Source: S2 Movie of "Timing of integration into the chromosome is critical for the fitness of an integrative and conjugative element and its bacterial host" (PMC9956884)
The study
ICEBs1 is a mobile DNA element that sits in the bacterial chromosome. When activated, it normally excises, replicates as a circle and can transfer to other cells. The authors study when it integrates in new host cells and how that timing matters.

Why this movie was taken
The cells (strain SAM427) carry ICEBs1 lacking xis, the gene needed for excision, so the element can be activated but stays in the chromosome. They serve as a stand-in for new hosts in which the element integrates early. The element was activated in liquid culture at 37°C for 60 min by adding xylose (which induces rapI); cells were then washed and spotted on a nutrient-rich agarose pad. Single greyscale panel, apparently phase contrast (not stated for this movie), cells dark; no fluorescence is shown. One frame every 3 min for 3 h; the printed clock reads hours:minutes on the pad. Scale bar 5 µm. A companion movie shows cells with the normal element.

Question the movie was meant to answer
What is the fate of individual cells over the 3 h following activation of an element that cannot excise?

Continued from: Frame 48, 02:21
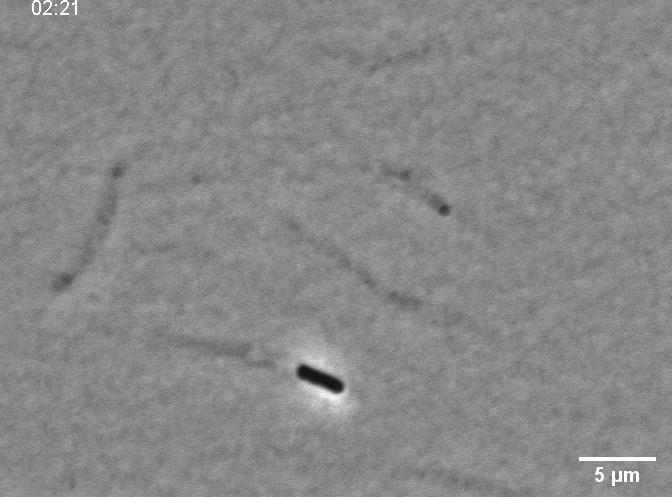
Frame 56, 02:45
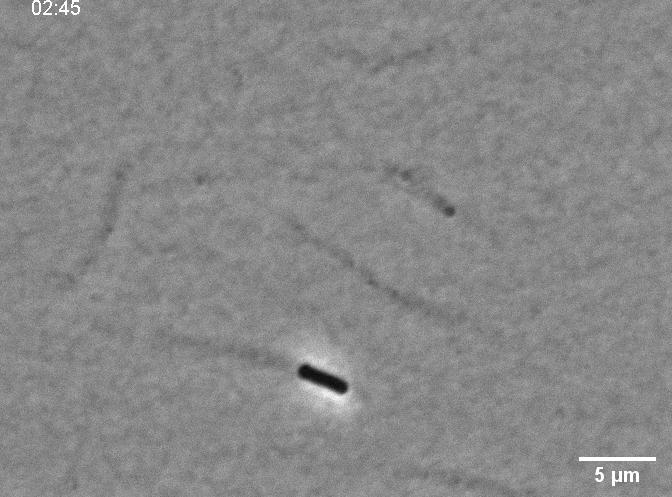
The sole dense compartment remains intact and is creeping longer, so its septum has now isolated it from its sister's lysis for at least 33 minutes. It lengthens by only about 6–8% in 24 minutes, from roughly 3.2 to 3.4 µm. The gain is small but steady from frame to frame, so wall synthesis has probably not stopped altogether, though it is far slower than the earlier rates. No notch appears, and it shows none of the shortening that preceded rupture in the older pair's survivor, so it probably keeps its turgor. It may be damaged and failing slowly like the isolated rod, which also crept for over 35 minutes before lysing, or it may lack a complete chromosome; neither can be seen here. Intact therefore still does not mean recovered.

The dead cells keep dispersing. The isolated rod's end clumps largely fade by 02:30, leaving a thin track, and the granular material beside the survivor also smooths out, probably as loosely held contents diffuse away. An older remnant retains a compact spot at one end, so some material stays trapped or bound to wall.

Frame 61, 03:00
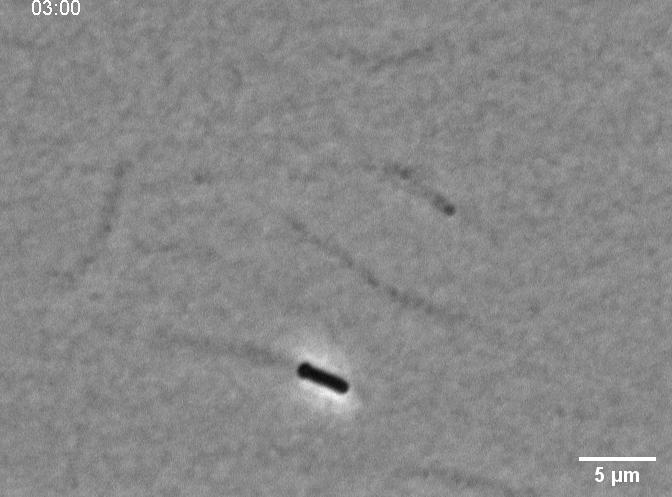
The last dense compartment stays intact but adds only about 2% in 15 minutes, so it ends the movie at about 3.5 µm, almost stalled and not recovering. Its septum has now separated it from its sister's lysis for 48 minutes, longer than the isolated rod held out after stalling. Its pole facing the dead sister, slightly wide all along, looks more bulbous from about 02:54, with a faint narrowing behind it. This could be local wall distortion or an off-centre septum, but it is near the resolution limit. The neighbouring remnants barely change, so what remains is probably mostly wall and bound material.

Four hours after induction began, all six starting lineages have lost cells and only one compartment remains dense. Cells typically kept growing for over an hour on the pad, then slowed or stalled and lysed, though a few disappeared without a clear remnant. In the companion movie, cells whose normal element can excise keep elongating and dividing for the same 3 h with no visible lysis. That ties death to activation of an element trapped in the chromosome, while the killing mechanism remains unseen here.

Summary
In these *B. subtilis* cells, activated ICEBs1 can express its genes and, from other work, start replicating inside the chromosome because it cannot excise. For the first hour on the pad, cells grew, sped up and split septa, though those septa may predate the damage and growth was slower than in companion cells with the normal element. Growth rates diverged by 01:12, even between sisters. The uppermost pair lysed by 01:18. One daughter of the older pair, the edge pair and one cell of the long pair were lost by 01:30, two of them where a neighbour's halo would hide a remnant. The older pair's other daughter stalled, shrank and lysed by 01:48. The long pair's remaining cell divided, but one daughter lysed by 02:00 and most of the other by 02:12. The curved rod reached about 17 µm without a definite notch and lysed by 02:06. The isolated rod was nearly stalled for over 35 minutes and lysed by 02:21. Only one compartment, about 3.5 µm long and barely growing, remained dense at 03:00.

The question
Most cells elongate, some complete division, and then nearly all slow or stall and are lost, usually by visible lysis. The movie answers clearly what happens to this small group: 00:00 to 01:00 shows growth, 01:18 to 01:30 the first losses, 01:48 to 02:21 the later lysis, and 03:00 a single intact compartment that is hardly growing. It answers only partly for the population, because six lineages are few and a cell or two may have detached. The companion movie supplies the control: with an element that can excise, cells slow for a while after about 01:12 but then keep growing and dividing without visible lysis, as reported elsewhere (PMC11841131). Lysis, not modest slowing, therefore marks the trapped element. Why cells die is not shown here. A companion DNA-stain movie of this strain shows abnormal nucleoids, and another, presented to exclude resident prophages, still shows cells bursting, so PBSX is probably not required. Separating replication damage from toxic element products needs mutants and reporters.

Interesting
1. The older pair's survivor shrank by about 10% while still dense, then ruptured within three minutes. Its membrane may have leaked before its wall opened, by whatever means. Confidence is low to moderate, from one clear case. Test: film propidium iodide entry in cells with and without prophages and with *nicK* deleted.

2. The curved rod more than quadrupled its length without visibly dividing, while the isolated rod nearly stalled unnotched. Division may be blocked by SOS-induced YneA, whose promoter is switched on after activation of the excisable element (PMC11841131), but hidden septa are possible. Confidence is moderate for delayed separation and low for YneA. Test: a membrane dye, FtsZ-GFP and an SOS reporter, with and without *yneA*.

3. Two attached pairs were lost together, yet one compartment outlasted its attached neighbour's lysis by 48 minutes, at a boundary where a notch was already visible. Septum completeness may decide whether lysis spreads, although shared damage history could synchronise sisters. Confidence is fairly high that a septum sealed the last compartment, low for the general rule. Test: photobleach cytoplasmic GFP across septa, then follow lysis; stain DNA and add an activation reporter to see whether the survivor has a chromosome and an active element.

